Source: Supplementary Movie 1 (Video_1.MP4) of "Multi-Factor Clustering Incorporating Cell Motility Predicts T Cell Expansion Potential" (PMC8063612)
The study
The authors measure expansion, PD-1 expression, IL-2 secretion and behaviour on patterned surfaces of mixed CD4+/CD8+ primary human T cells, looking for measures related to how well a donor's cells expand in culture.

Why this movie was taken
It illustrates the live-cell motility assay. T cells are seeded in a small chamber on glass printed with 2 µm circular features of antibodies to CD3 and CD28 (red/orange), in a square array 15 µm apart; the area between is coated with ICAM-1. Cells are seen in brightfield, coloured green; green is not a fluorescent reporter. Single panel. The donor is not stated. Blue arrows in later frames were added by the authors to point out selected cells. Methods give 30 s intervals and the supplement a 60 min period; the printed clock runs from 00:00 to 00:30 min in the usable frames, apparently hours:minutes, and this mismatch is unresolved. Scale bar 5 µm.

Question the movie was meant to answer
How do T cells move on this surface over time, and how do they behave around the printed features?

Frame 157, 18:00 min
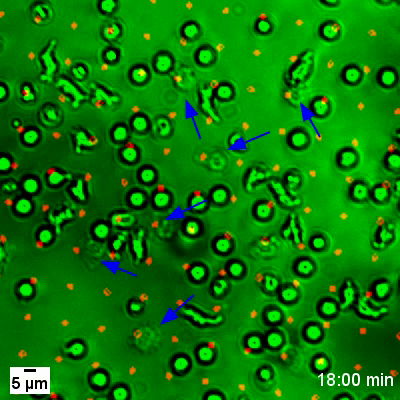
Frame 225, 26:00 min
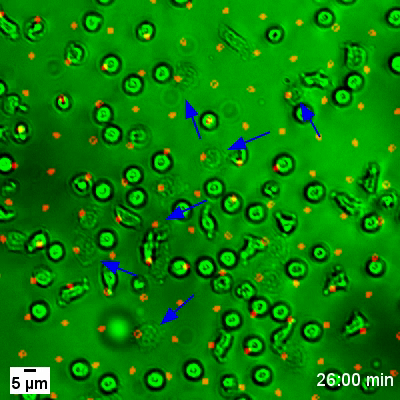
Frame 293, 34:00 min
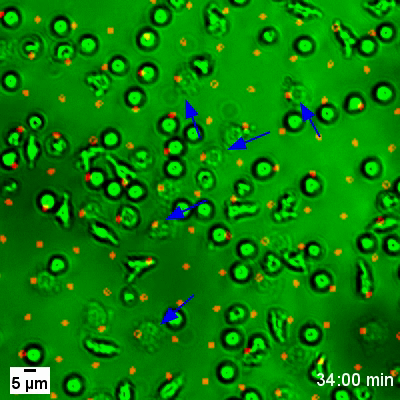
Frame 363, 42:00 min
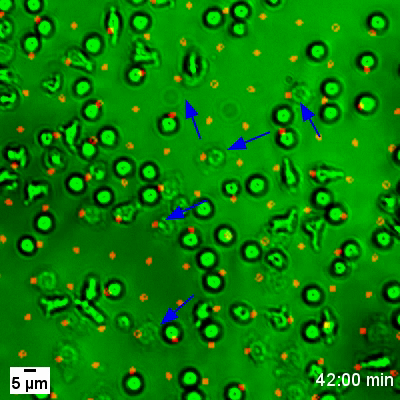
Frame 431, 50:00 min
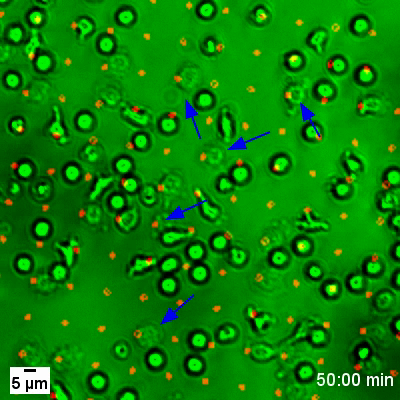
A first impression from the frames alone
Central 'flattened' cell is pale without a clearly enlarged footprint. The central arrowed cell is faint from about 17:00, yet its outline is only about 8 to 9 µm wide, close to that of the round cells, while the lower arrowed cell is clearly broader. If volume is conserved, an 8 µm sphere can't become a very thin sheet without spreading wider, so low contrast in this cell may not mean a thin lamella. It could be a dome held at a lower height, a smaller cell, an invisible thin margin, or a cell that lost dry mass through membrane damage. In the frames where focus shifts (41:30, 45:00, 53:30) it becomes a dark disc more like its neighbours, which argues against an empty ghost. The pale cells may therefore be two different states counted as one.

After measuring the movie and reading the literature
Pale T cell has a faint outer margin
One stopped, pale T cell that looked too narrow to be flattened is a cell that had crawled in and shows a faint wider margin around its thicker centre, which fits ordinary T-cell spreading better than a second kind of pale cell.

What cannot be tested comes first: this movie has no contact imaging, phase imaging or membrane dye, so thickness, dry mass and integrity stay unproven. The findings concern one cell, compared with 10 other pale and 27 round cells in one frame.

The first reader noted that an arrowed pale cell near the centre looks hardly wider than a round cell, argued by volume that it cannot be a thin sheet, and suggested pale cells may be two states.

The narrow core is real. In 3 of 3 focus-shifted images it is a dark disc of 7.6-8.6 µm, and the lower arrowed cell is broader and fainter. The images are distinct at 30 s steps and do not drift.

The missing footprint is not. Followed back, the cell crawls in, stops beside a feature and pales within a few minutes. At about 17:00 a fainter eccentric outline 13-14 µm long surrounds core and feature; at 45:00 a grey skirt remains beside the disc. In a control on that frame, its edge radius is 5.5 µm, beyond 27 of 27 round cells (median 3.7, largest 5.2) and equal to the pale median. Outer texture exceeds the local background in 65 of 67 clean image-sectors.

Some results limit this. A tighter threshold gives 8.6 rather than 10.3 µm at the same frame. Late extents on two sides are only 4-5 µm. Two of 27 round cells have as much dark ring, so fringes contribute. I first thought the margin retracted; outer texture persists in 30 of 30 late image-sectors, so I withdraw that.

The two-state idea rests on two cells. With margins included they measure 5.5 and 5.7 µm in edge radius. Eleven pale cells cannot exclude a mixture, but none is needed. A leaky ghost is unlikely: the cell arrived crawling, its core reverses contrast with focus, and its summed darkness is not reduced, though this is not a mass measurement.

The best account is a thicker body with a faint margin, inferred to be a lamella. The volume argument also allows a modest dome about 4.6 µm high on an 8 µm base (arithmetic).

The paper says only that arrowed cells stopped migrating. Its Figure 2A shows both broad contacts with darker centres and narrow contacts on this pattern. AFM of human CD4 T cells shows the same body-plus-lamella form, and arrest with spreading on printed spots is known. The remaining lesson is technical: do not read footprint from brightfield cores.

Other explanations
1. Two distinct pale states (first reader): about 10%. For: the two arrowed cells differ in core width, texture and depth in 3 of 3 focus-shifted frames. Against: edge radius 5.5 against 5.7 µm for the lower cell, and outline 10.3 against 10.9 µm. Eleven cells, one failed and one contaminated, cannot exclude a mixture; no formal test of two modes was possible.

2. Simply a lower dome without margin: about 7%. For: an 8 µm base with the volume of a 6.8 µm sphere needs only about 4.6 µm height (my arithmetic), and late E/S extents are short. Against: the second outline and skirt.

3. Leaky cell with lost dry mass: about 5%. For: pale and stationary. Against: live arrival, focus reversal, summed darkness not reduced. No dye, so open.

4. Fringe or focus artefact: about 3%. For: 2 of 27 round cells reach the same dark-ring share. Against: the early outline is eccentric and encloses the feature; edge radius exceeds all 27.

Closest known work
Nearest, opened: PMC8360652, AFM height maps of primary human CD4 T cells on anti-LFA-1/CD3/CD28 glass: raised body with flattened dynamic lamellipodia. Same architecture; uniform coating, not brightfield.

PMC4657482 (opened): Jurkat cells by IRM spread to 10-100 µm² in 2-3 min, then slowly shrink; area depends on ligand. Shows that contact size varies widely; different cells and ligand.

PMC5775504 (opened): human T cells arrest and spread on stamped anti-CD3 spots with ICAM-1 and CCL21. Same behaviour, 10 µm spots.

PMC7991639 (opened): flatter T cells on continuous than patterned anti-CD45. Related.

PMC3954838 (opened): synapse arrays, T cells migrate until they meet spots. Different question.

Shen 2008, the parent assay, was not found by search and not opened. Left as new: only that one such margin is faint in this brightfield movie, which is a technical caution.

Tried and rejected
Radial-profile diameters discarded: centre refinement drifted to the window edge. Unmasked directional extents replaced by masked sectors. The optical-ring control in a check is itself an object, so only the blank patch counts. Frame-to-frame activity maps mix fringes and passing cells. Phase recovery from focus changes not attempted because the display is clipped. Some round-cell outlines in a check include halo. The margin-retraction claim was dropped after a check.

